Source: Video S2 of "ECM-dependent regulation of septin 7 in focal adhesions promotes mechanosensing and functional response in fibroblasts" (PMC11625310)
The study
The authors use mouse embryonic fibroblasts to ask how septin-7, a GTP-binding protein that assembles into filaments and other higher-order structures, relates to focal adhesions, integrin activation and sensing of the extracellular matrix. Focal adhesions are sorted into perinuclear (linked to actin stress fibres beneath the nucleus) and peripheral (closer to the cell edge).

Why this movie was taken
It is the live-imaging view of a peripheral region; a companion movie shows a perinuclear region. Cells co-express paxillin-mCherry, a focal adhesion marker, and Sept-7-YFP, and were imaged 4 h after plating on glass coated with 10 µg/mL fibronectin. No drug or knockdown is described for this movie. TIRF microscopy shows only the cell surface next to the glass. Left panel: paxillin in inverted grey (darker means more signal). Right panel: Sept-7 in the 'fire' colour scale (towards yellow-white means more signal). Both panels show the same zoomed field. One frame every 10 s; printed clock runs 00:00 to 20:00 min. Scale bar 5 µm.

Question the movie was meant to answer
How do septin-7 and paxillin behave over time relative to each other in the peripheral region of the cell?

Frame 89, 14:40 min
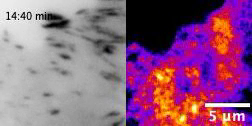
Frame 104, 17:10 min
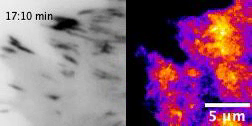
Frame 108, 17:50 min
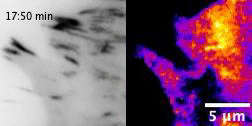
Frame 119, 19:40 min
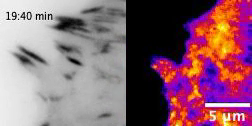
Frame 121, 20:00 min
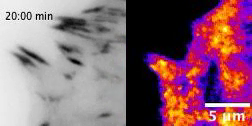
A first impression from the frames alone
The septin-poor slit reopens repeatedly at almost the same place for over six minutes. Seen: a narrow Sept-7-poor slit, elongated roughly parallel to the old cell margin, is present at 13:40, 14:40, 15:20 and 16:00-16:30. It merges into the large gap at 17:40-18:10, partly refills at 19:40 and is a sharp slit again at 20:00. Its centre shifts inward by only about 1 µm while the front moves by several µm. My notes treated the late gaps as separate events. Inference: this may be one persistent boundary that excludes septin, such as a transverse actin arc, a dense non-septin actin zone, a membrane fold or an organelle pressed to the membrane. Diffuse paxillin shows no matching slit, which argues against lift-off alone.

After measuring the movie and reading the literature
Dark septin slit is real; its cause is unproven
In one movie of one cell region, a narrow strip with little septin stays at nearly the same place for over six minutes while adhesions slide past, but the septin brightness itself flickers in uneven stripes, so patchy laser light is the single likeliest cause (a bit under even odds) and a true septin-free zone is not shown.

The decisive tests cannot be run on these files: there is no flat-field image, no stage shift, no second TIRF azimuth and no cytosolic or membrane reference in the septin colour. What follows is therefore a secure observation with an unsettled cause, from one slit in one movie.

Seen: a narrow septin-poor trough sits behind the notch. It is dimmer than both flanks in 39 of 39 frames from 83 to 121, and below 60% of the weaker flank in 32. It does not close and reopen; its contrast fluctuates and it widens into the large gap near 18:00. It moves about 0.4-0.5 µm. Over the same period the surrounding septin pattern shifts 0-1 px in three of three boxes, while adhesions shift 8 px. The measure can detect moving septin: early in Video S1 it gives 10 px, with adhesions at 9 px. This speaks against an actin arc carried inward with the adhesions.

For an optical cause: septin in this movie flickers 7-19% by region from frame to frame, paxillin 0.9-3%. In late frames the main septin flicker mode is arranged in columns, and flicker in the slit correlates 0.59 with higher rows in the same columns. Neighbouring ridges and troughs lie about 3.3 µm apart. Uneven fields are a known fault of fixed-spot 488-nm TIRF.

Against it: the trough is missing in two of six row bands and before about frame 82, although cell already covers the place, and it leans slightly. Its static shape does not match the flicker mode in the slit region (r = -0.50 with the static image, 0.15 with its gradient). The flicker is columnar in only three of six region-periods; paxillin's weaker fluctuations in this movie are column-biased too; and in Video S1 paxillin fluctuates as much as septin. Video S1 has a stationary dark trough, but with about twice the spacing.

I put uneven excitation at about 45%, a true non-sliding septin-poor corridor at about 25%, and membrane thinning or an organelle at about 23%. Thinning gains from a shallow paxillin trough of about 10% late in the movie; it loses because septin differs threefold where diffuse paxillin is equal.

The source paper shows this movie in Figure 1G without marking the strip, and the passages read do not discuss it. Searches found no report of a stationary septin-free slit in a lamella. With artefact as the likeliest single class, that absence is weak evidence of novelty. Shifting the stage during imaging would decide: an optical stripe stays with the camera, a cellular corridor moves with the cell.

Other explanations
(1) Real septin-poor corridor in cortex or membrane that does not slide with adhesions, about 25%. For: local extent (4 of 6 bands), late onset, lean, mismatch with flicker mode, threefold septin difference at equal diffuse paxillin (frames 118-121: 135 at x=68, 37 at x=82, paxillin 81 at both). Against: S2 septin flicker structure and the same-column correlation. Untested: F-actin, myosin, membrane.
(2) Local thinning or lift-off of the basal surface, or an organelle pressed on it, about 23%. For: shallow paxillin trough at the slit late, interior septin-versus-paxillin spatial correlation 0.48, 0.67, 0.89, 0.74 over four successive blocks (partly a shared gradient), slit flicker correlation 0.37 with paxillin; clipping turns dim septin black. Against: the threefold difference above.
(3) Transverse arc carried inward by flow, about 5%: pattern shift 0-1 px against 8 px for adhesions; the centroid moves 4 px, so slow drift is not excluded.
(4) Random noise or compression, about 2%: 39 of 39 frames at one position.
Stage drift: not supported; one adhesion near x=78 holds still in frames 60-80.

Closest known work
Nearest opened: PMC4550233, stationary-spot 488-nm TIRF gives fringes, scatter and organelle shadows that obscure image detail; spinning the spot removes them. Same: streaky uneven TIRF fields. Differs: an optics demonstration, not septin, no slow onset over a partial height. PMC5132149 (opened): micrometre-scale coherent fringes give false gaps in labelled structures. PMC11077590 (opened): fibroblast SEPT9 network bounding an EPLIN layer at lamellipodia, and transverse arcs; no stationary septin-free slit in the passages read. Abstract only, not opened: PMC6704125, PMC10009165. Left as new if the slit were cellular: a narrow septin-poor strip that stays put as adhesions slide past; seen once.

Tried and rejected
Random reappearance: rejected, 39 of 39 frames. Flow-carried arc: disfavoured. Pure lift-off: insufficient. One constant camera-fixed fringe: rejected as a complete cause, because the trough is absent before about frame 82 and in 2 of 6 row bands. Common fringe shared by S1 and S2: not supported, spacing about 65 px against 30 px; flicker traces uncorrelated, -0.08. My first-draft claim that columnar flicker is septin-specific and general: withdrawn after the paxillin and early-frame controls.

